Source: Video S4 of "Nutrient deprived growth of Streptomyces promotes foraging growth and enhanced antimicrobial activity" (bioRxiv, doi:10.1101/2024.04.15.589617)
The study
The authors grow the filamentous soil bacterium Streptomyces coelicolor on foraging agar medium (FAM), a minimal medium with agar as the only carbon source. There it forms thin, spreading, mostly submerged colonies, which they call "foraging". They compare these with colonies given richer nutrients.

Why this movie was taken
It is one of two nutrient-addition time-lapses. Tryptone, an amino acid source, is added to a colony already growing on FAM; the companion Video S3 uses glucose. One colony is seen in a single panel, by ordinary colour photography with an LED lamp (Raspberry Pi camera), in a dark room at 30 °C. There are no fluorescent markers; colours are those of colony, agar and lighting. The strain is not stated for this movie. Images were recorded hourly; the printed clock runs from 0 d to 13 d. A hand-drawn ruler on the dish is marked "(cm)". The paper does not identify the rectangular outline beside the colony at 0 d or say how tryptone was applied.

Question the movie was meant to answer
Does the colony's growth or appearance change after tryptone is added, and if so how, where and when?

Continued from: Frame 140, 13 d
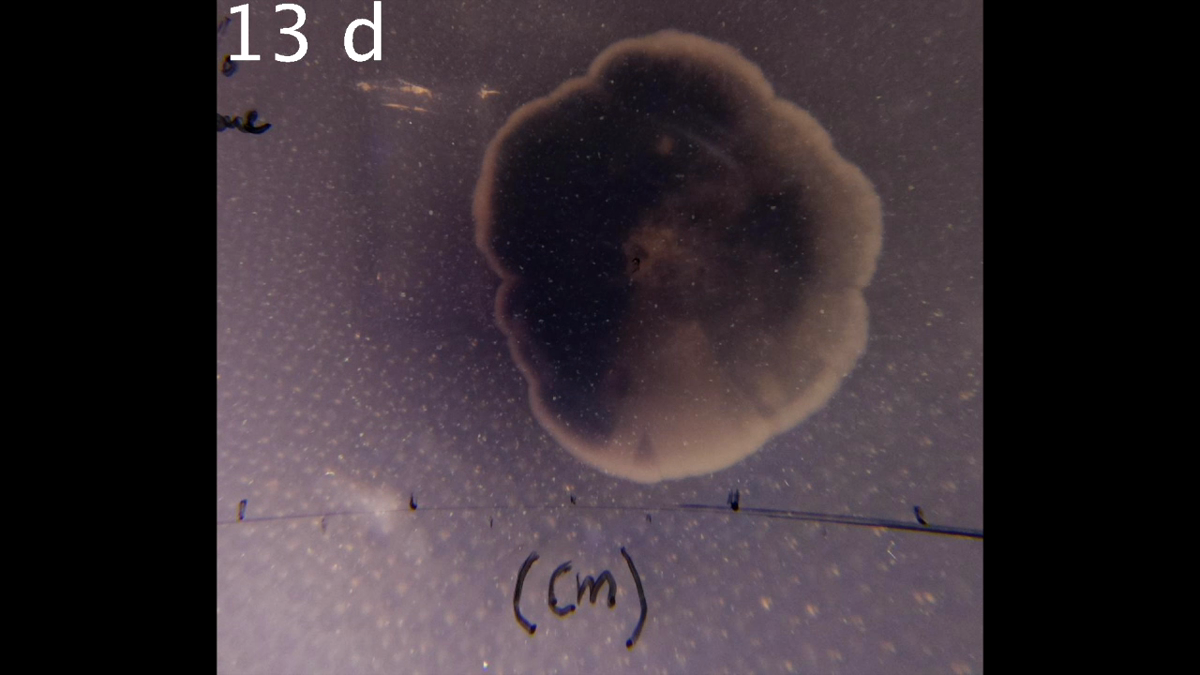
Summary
*S. coelicolor* grows as branching hyphae that extend at their tips; on FAM they have only agar as a carbon source, probably digested by secreted agarases. At 0 d the mycelium is a thin, lobed, translucent sheet about 1.4–1.5 cm across. During the first 1–2 d it becomes dense and cream-coloured, the side facing the rectangle several hours ahead of the far side, probably because imported amino acids let existing hyphae branch and fill the clefts. From about day 2 the mycelium makes dark purple pigment, probably actinorhodin with some prodiginines. It starts near the centre and along one seam, fills the facing half of the smooth lobe by 3 d, and joins into a nearly black crescent by 6 d. The far lobes darken mainly from 3 to 6 d and more slowly until about 9 d. Pigment also enters the agar, visibly at 4 d and strongly by 6 d. Tip growth continues throughout behind a pale, probably younger rim, bringing the colony to about 2.5 by 2.7 cm at 13 d. No distinct white aerial layer appears.

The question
Largely answered for appearance, partly for growth. After addition the whole colony thickens within about 1.5 d, with the facing flank leading, then pigments patchily (2–6 d) and exports pigment (4–9 d). An unfed FAM colony in a companion movie stays pale, with no dark pigment through 52 d of age, which supports tryptone as the cause. The effect on spreading is brief: in the first day the front gains about 0.5–0.6 mm on the facing flank and 0.25–0.35 mm on the far one; the far side then speeds up to 0.5–0.6 mm per day at 2–3.5 d. Later rates are steady at 0.3–0.5 mm per day, no faster than the unfed colony (near 0.5 mm per day at a similar size). By 13 d the facing edge has gained about 5 mm, the far edge about 6 mm, the cream sector about 6.5 mm and the dark flank only about 4 mm. The moving lead from near to far side fits diffusion from the rectangle, probably a tryptone slab. The unfed colony is a different plate of different age, and there are no pre-addition frames, so the comparison is not a strict control.

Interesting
1. Half of the smooth lobe stays much paler than its heavy-producing neighbour from 3 to 13 d, though it slowly dims, and its edge advances farthest. It may be a lineage that saves resources by making little antibiotic, or one with a different local nutrient supply. Lineage is moderately likely. Test: restreak both halves on fresh medium, measure pigment and growth, and sequence them.

2. A dark fleck appears in that sector's outer part at about 10 d and becomes an outward-widening wedge by 13 d. This could be a heritable variant regaining pigment or losing density; in this species chromosome deletions can give antibiotic overproducers [PMC11923614]. Confidence is low, given its size. Test: microscopy, then subculture and sequencing of the wedge.

3. The unpigmented rim stays about 1 mm wide on the facing flank, but opposite the rectangle it widens from about 1.7 mm at 8 d to 2.5 mm at 11–13 d. Pigmentation therefore lags growth more on the far side, perhaps because hyphal density or tryptone-derived nutrients there reach a switching threshold later. The difference is fairly certain, the cause is not. Test: image an actinorhodin-promoter reporter with local biomass, and vary the tryptone dose.

